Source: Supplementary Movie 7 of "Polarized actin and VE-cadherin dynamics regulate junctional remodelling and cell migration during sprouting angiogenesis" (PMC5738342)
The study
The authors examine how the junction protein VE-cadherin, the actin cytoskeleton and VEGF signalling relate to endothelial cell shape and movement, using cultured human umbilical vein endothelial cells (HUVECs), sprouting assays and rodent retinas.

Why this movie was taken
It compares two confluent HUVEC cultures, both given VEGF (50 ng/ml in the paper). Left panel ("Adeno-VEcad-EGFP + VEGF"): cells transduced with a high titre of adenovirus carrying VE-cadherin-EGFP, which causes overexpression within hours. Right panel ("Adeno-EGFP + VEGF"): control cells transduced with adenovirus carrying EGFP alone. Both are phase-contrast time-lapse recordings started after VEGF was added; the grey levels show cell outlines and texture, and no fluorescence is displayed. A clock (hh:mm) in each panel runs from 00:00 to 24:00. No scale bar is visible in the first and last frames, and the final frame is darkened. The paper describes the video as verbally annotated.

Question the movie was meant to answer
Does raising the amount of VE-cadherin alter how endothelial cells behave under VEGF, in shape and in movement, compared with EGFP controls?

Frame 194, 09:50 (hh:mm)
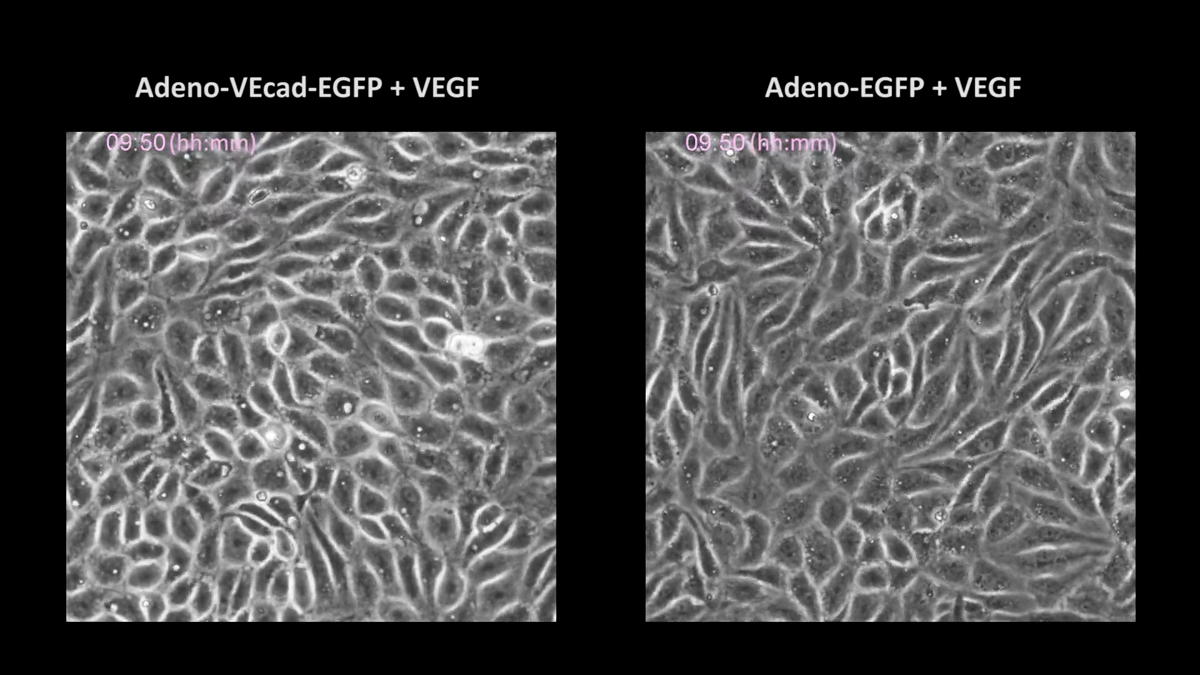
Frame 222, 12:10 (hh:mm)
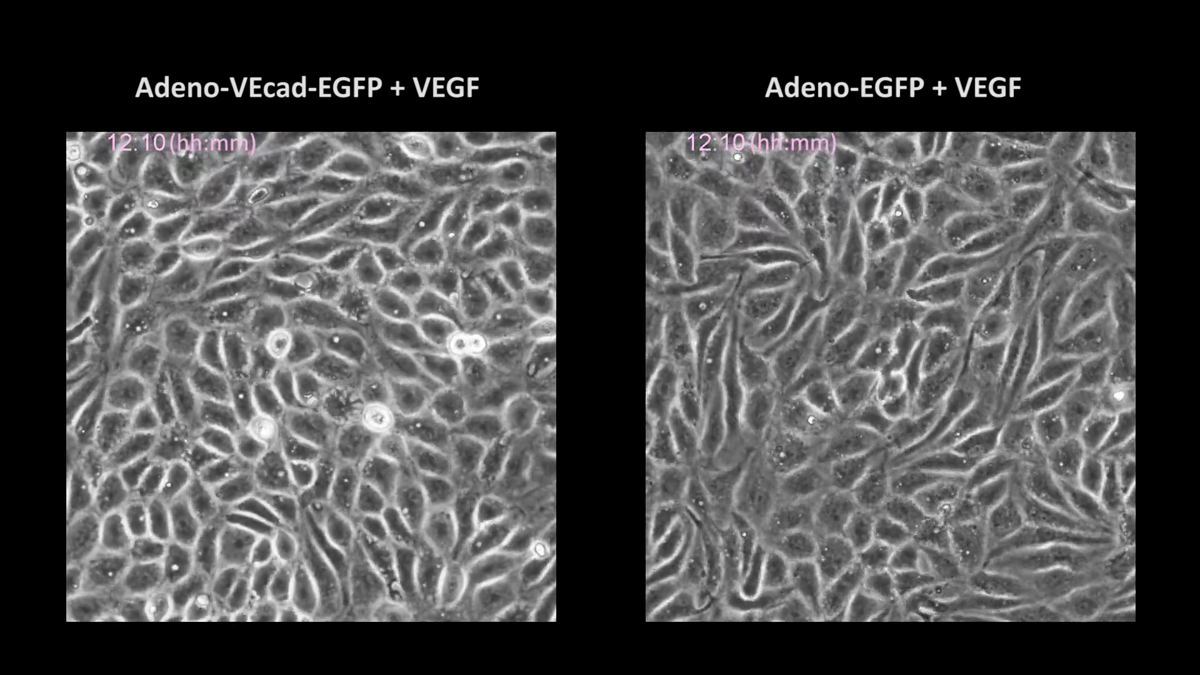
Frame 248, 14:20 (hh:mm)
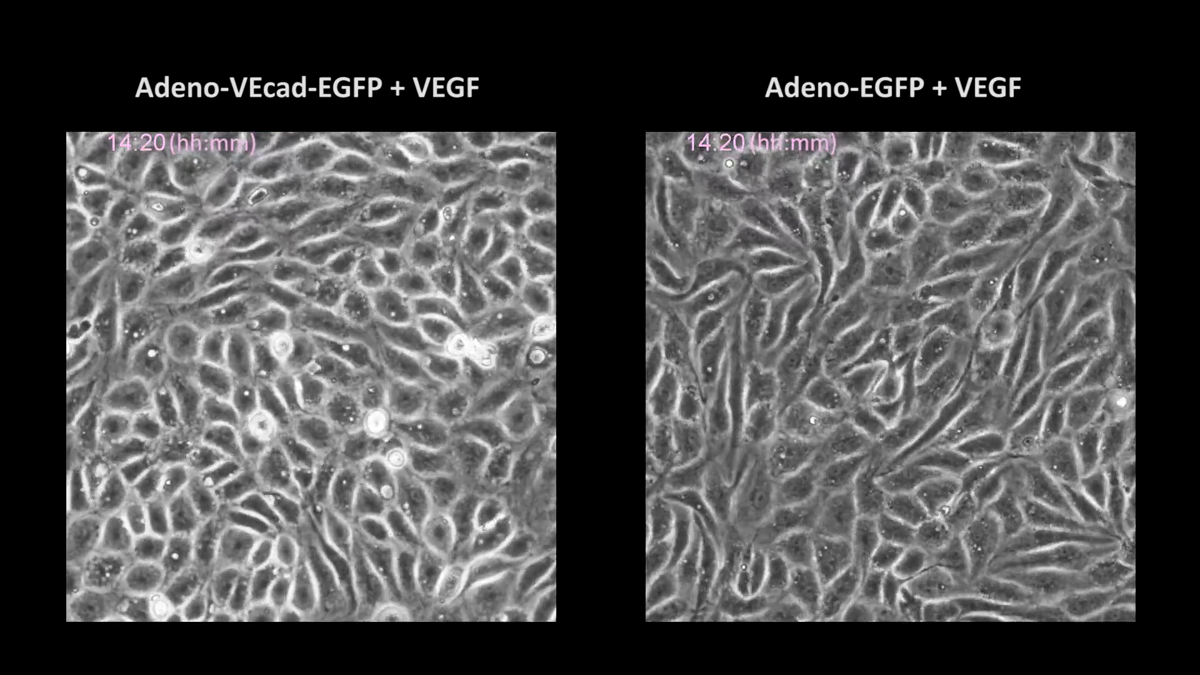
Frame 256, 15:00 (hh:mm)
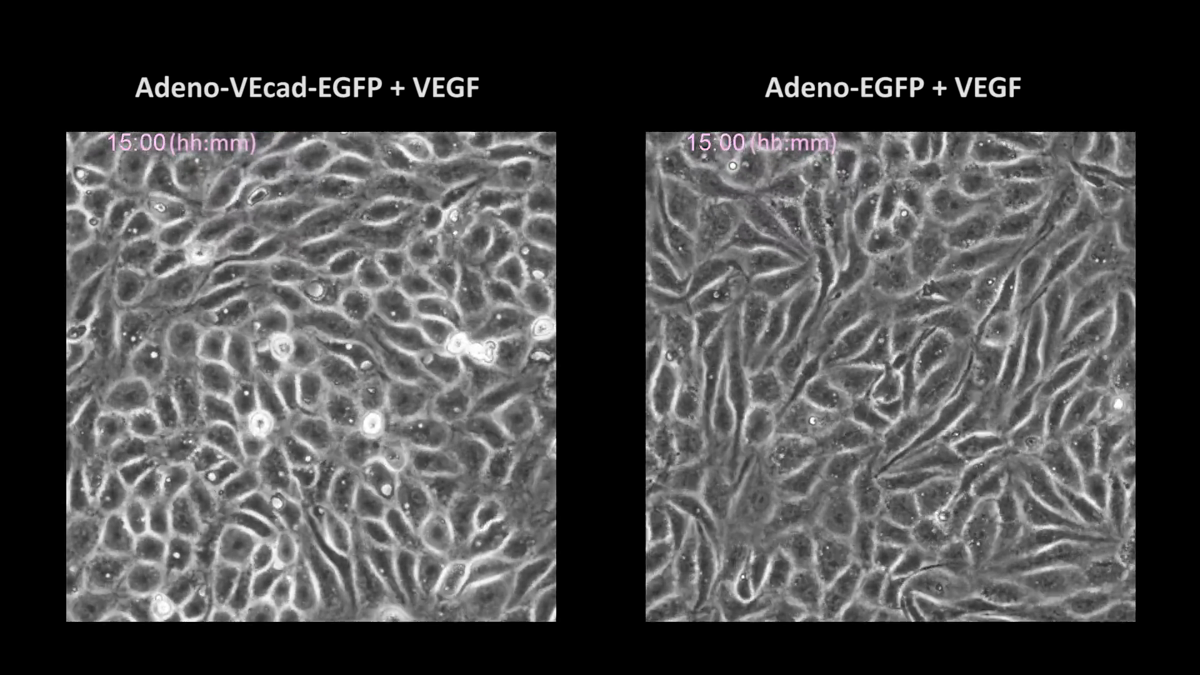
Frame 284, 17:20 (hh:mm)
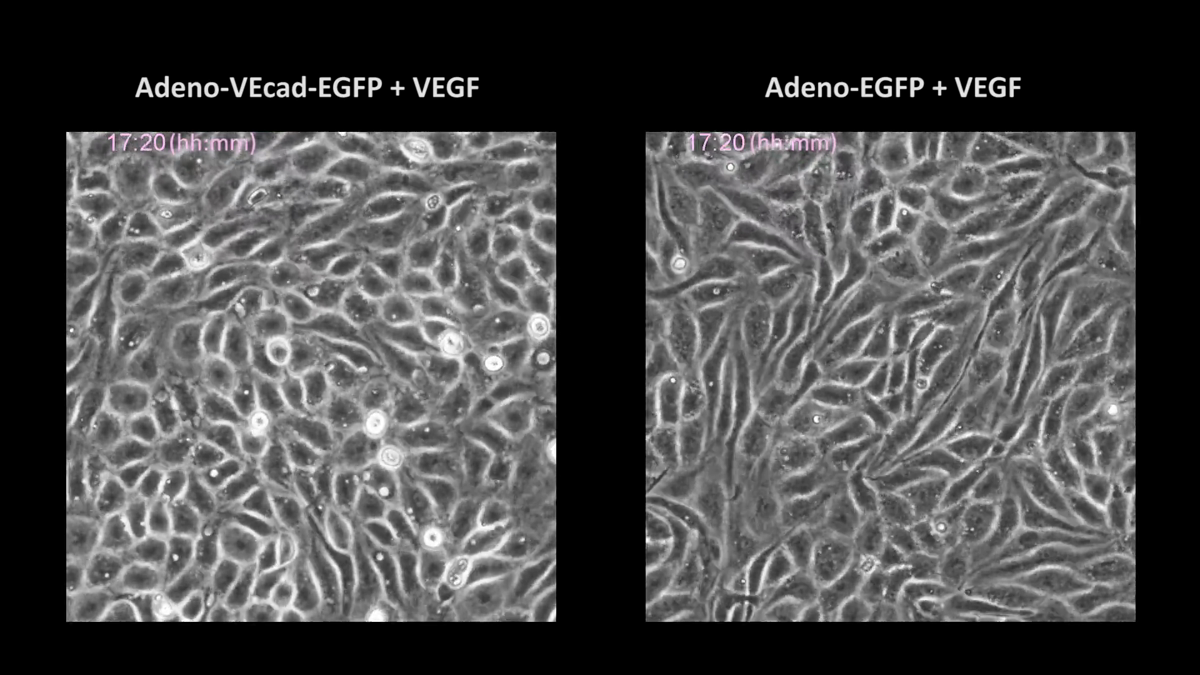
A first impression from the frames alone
Rounded cells stay lodged in a closed VE-cadherin sheet for many hours instead of dividing or being shed. In the frames, a central cell is visibly rounding by 08:30, is bright by about 10:50 and is still bright and round in nearly the same place at 24:00. A second, to its right, is round from about 11:30 to 24:00. Rounded cells go from about two at 12:00 to ten or so from 18:00, against none or one in the controls. From established knowledge, normal mitotic rounding is much shorter, and dying cells in a monolayer are usually extruded or detach. My inference is that excess VE-cadherin may tether dying or mitotically stalled cells, so that the event begins but release or cytokinesis fails. Plain overload toxicity or viral stress is an equally serious explanation.

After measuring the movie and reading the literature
Rounded cells persist in VE-cadherin-overloaded endothelial sheet
In one field of human endothelial cells making too much VE-cadherin, ten tracked cells rounded up and were all still in place at the end of the day-long movie, but the movie cannot say whether extra adhesion holds them or the overload is simply harming them.

First, what could not be tested. Whether VE-cadherin causes the rounding or holds the cells needs expression level per cell, a death marker, membrane contacts, matched viral doses and an adhesion-dead mutant. None is in this phase-contrast movie, and there is one field per condition.

The rounded cells themselves are real. Both named cells go from flat to raised to compact and are there at 24 h. Ten of ten rounded cells that I followed were still present at the end, though I chose them because they were visible late. Detected objects rise from about 1 to 12 per frame in VE-cadherin and stay near 1-3 in EGFP; tracks of four hours or more number 14 against 2. The stricter cut of another detector missed this excess.

The onset is the more telling part. In five of five VE-cadherin cells seen at ten-minute steps, rounding lacks obvious blebbing. The only clear EGFP death, one cell, blebs abruptly. One VE-cadherin cell rounds, partly respreads and rounds again, so it could still change shape. Cells sampled hourly cannot speak to blebbing, and one ends fragmented.

Several results go against tethering. Movie 6 has no overexpression, yet 11, 17 and 19 tracks exceed four hours in its three panels, against 12 in VE-cadherin. Round cells moved less than the tissue around them in seven of ten cases rather than with it. At least two small round bodies vanish from the VE-cadherin field within about 1.5 h, so bodies can leave. Failed division is unlikely but lacks a positive control.

The simplest account is overload or vector stress in some cells. Fig. 2h shows a few very bright expressers, and Fig. 2g about four-fold overall. That the rounding cells are those bright cells is inference. Fig. 2i shows bright bodies in EGFP cultures too.

The paper plots elongation, velocity and VEGFR2 in Fig. 4n-o; nothing read in text, Figs 2 and 4, Supplementary Fig. 3 or legends mentions the round cells. Supplementary Fig. 1a was not viewed. The nearest idea opened is the fly work in which uncleavable Armadillo keeps cadherin on dying cells. What remains new is only a description in one field: lasting round cells, and one partial reversal. Observation confirmed; cause undetermined; likely ordinary stress.

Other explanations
(1) Excess VE-cadherin tethers dying cells and blocks release, about 0.1. For: 10 of 10 selected cells remain. Against: Movie 6 has long-lived bodies without overexpression (11 tracks >4 h even in siNt); round cells did not follow their neighbours closely, moving less than the surrounding annulus in 7 of 10, where tethering would predict co-movement; at least 2 small round bodies in the VEcad panel appear and are gone after about 1-1.5 h, so bodies are lost from this field; contacts invisible. (2) Ordinary dying cells that any slow culture retains, about 0.2. For: Movie 6; VEcad flow 0.86-1.33 against EGFP 1.19-1.90 px/20 min. Against: onset without obvious blebbing in 5 of 5. (3) Mitotic stall or failed division, about 0.03; slow onset and no division seen, but no normal division was captured, so the test has no positive control. (4) Field, batch or viral-dose difference, about 0.07; one field each. (5) Display artefact: rejected for the named cells, resolved for hours.

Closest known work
Nearest by system: PMC5738342 (source; passages and figures opened): same cells and movie, reports blocked elongation and migration, not round cells. Nearest by idea: PMC2657781 (passages opened): in Drosophila, caspase-resistant Armadillo keeps DE-cadherin longer at the membrane of apoptotic cells; different tissue and protein, no hours-long retained bodies in the passages; it warns that wild-type Armadillo overexpression also delays apoptosis. PMC13154952 (passages opened): matriptase loss impairs extrusion and mitosis in epithelium; different adhesion molecules. PMC7815704 (passages opened): high VE-cadherin blocks JAIL; no rounding in the passages. PMC13522565 (not opened). Left as new: only the description of late, lasting round cells in this one VE-cadherin-overexpressing HUVEC field, and one partial respreading; no mechanism. Ten title/abstract searches found no such case.

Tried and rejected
Strict z-score cut of 3.5 found no VEcad excess late and missed most visible round cells, so not taken as a negative. First short-event detector gave only a VEcad picture; replaced. Mitosis search: mostly debris, no clear division in the first 16 short tracks per panel; not all checked. Movie 5 counts inflated by magnification. Co-movement test: net moves 0-8 px against 7.5 px median for random points in the sheet (quartiles 4.7-10.1), less than annulus in 7 of 10, more in 3; does not support tethering, and not decisive because the tracker jumps up to 11 px and start times differ; panel drift was not subtracted. Radius fit failed in some cells. Clearance time in EGFP not measurable.

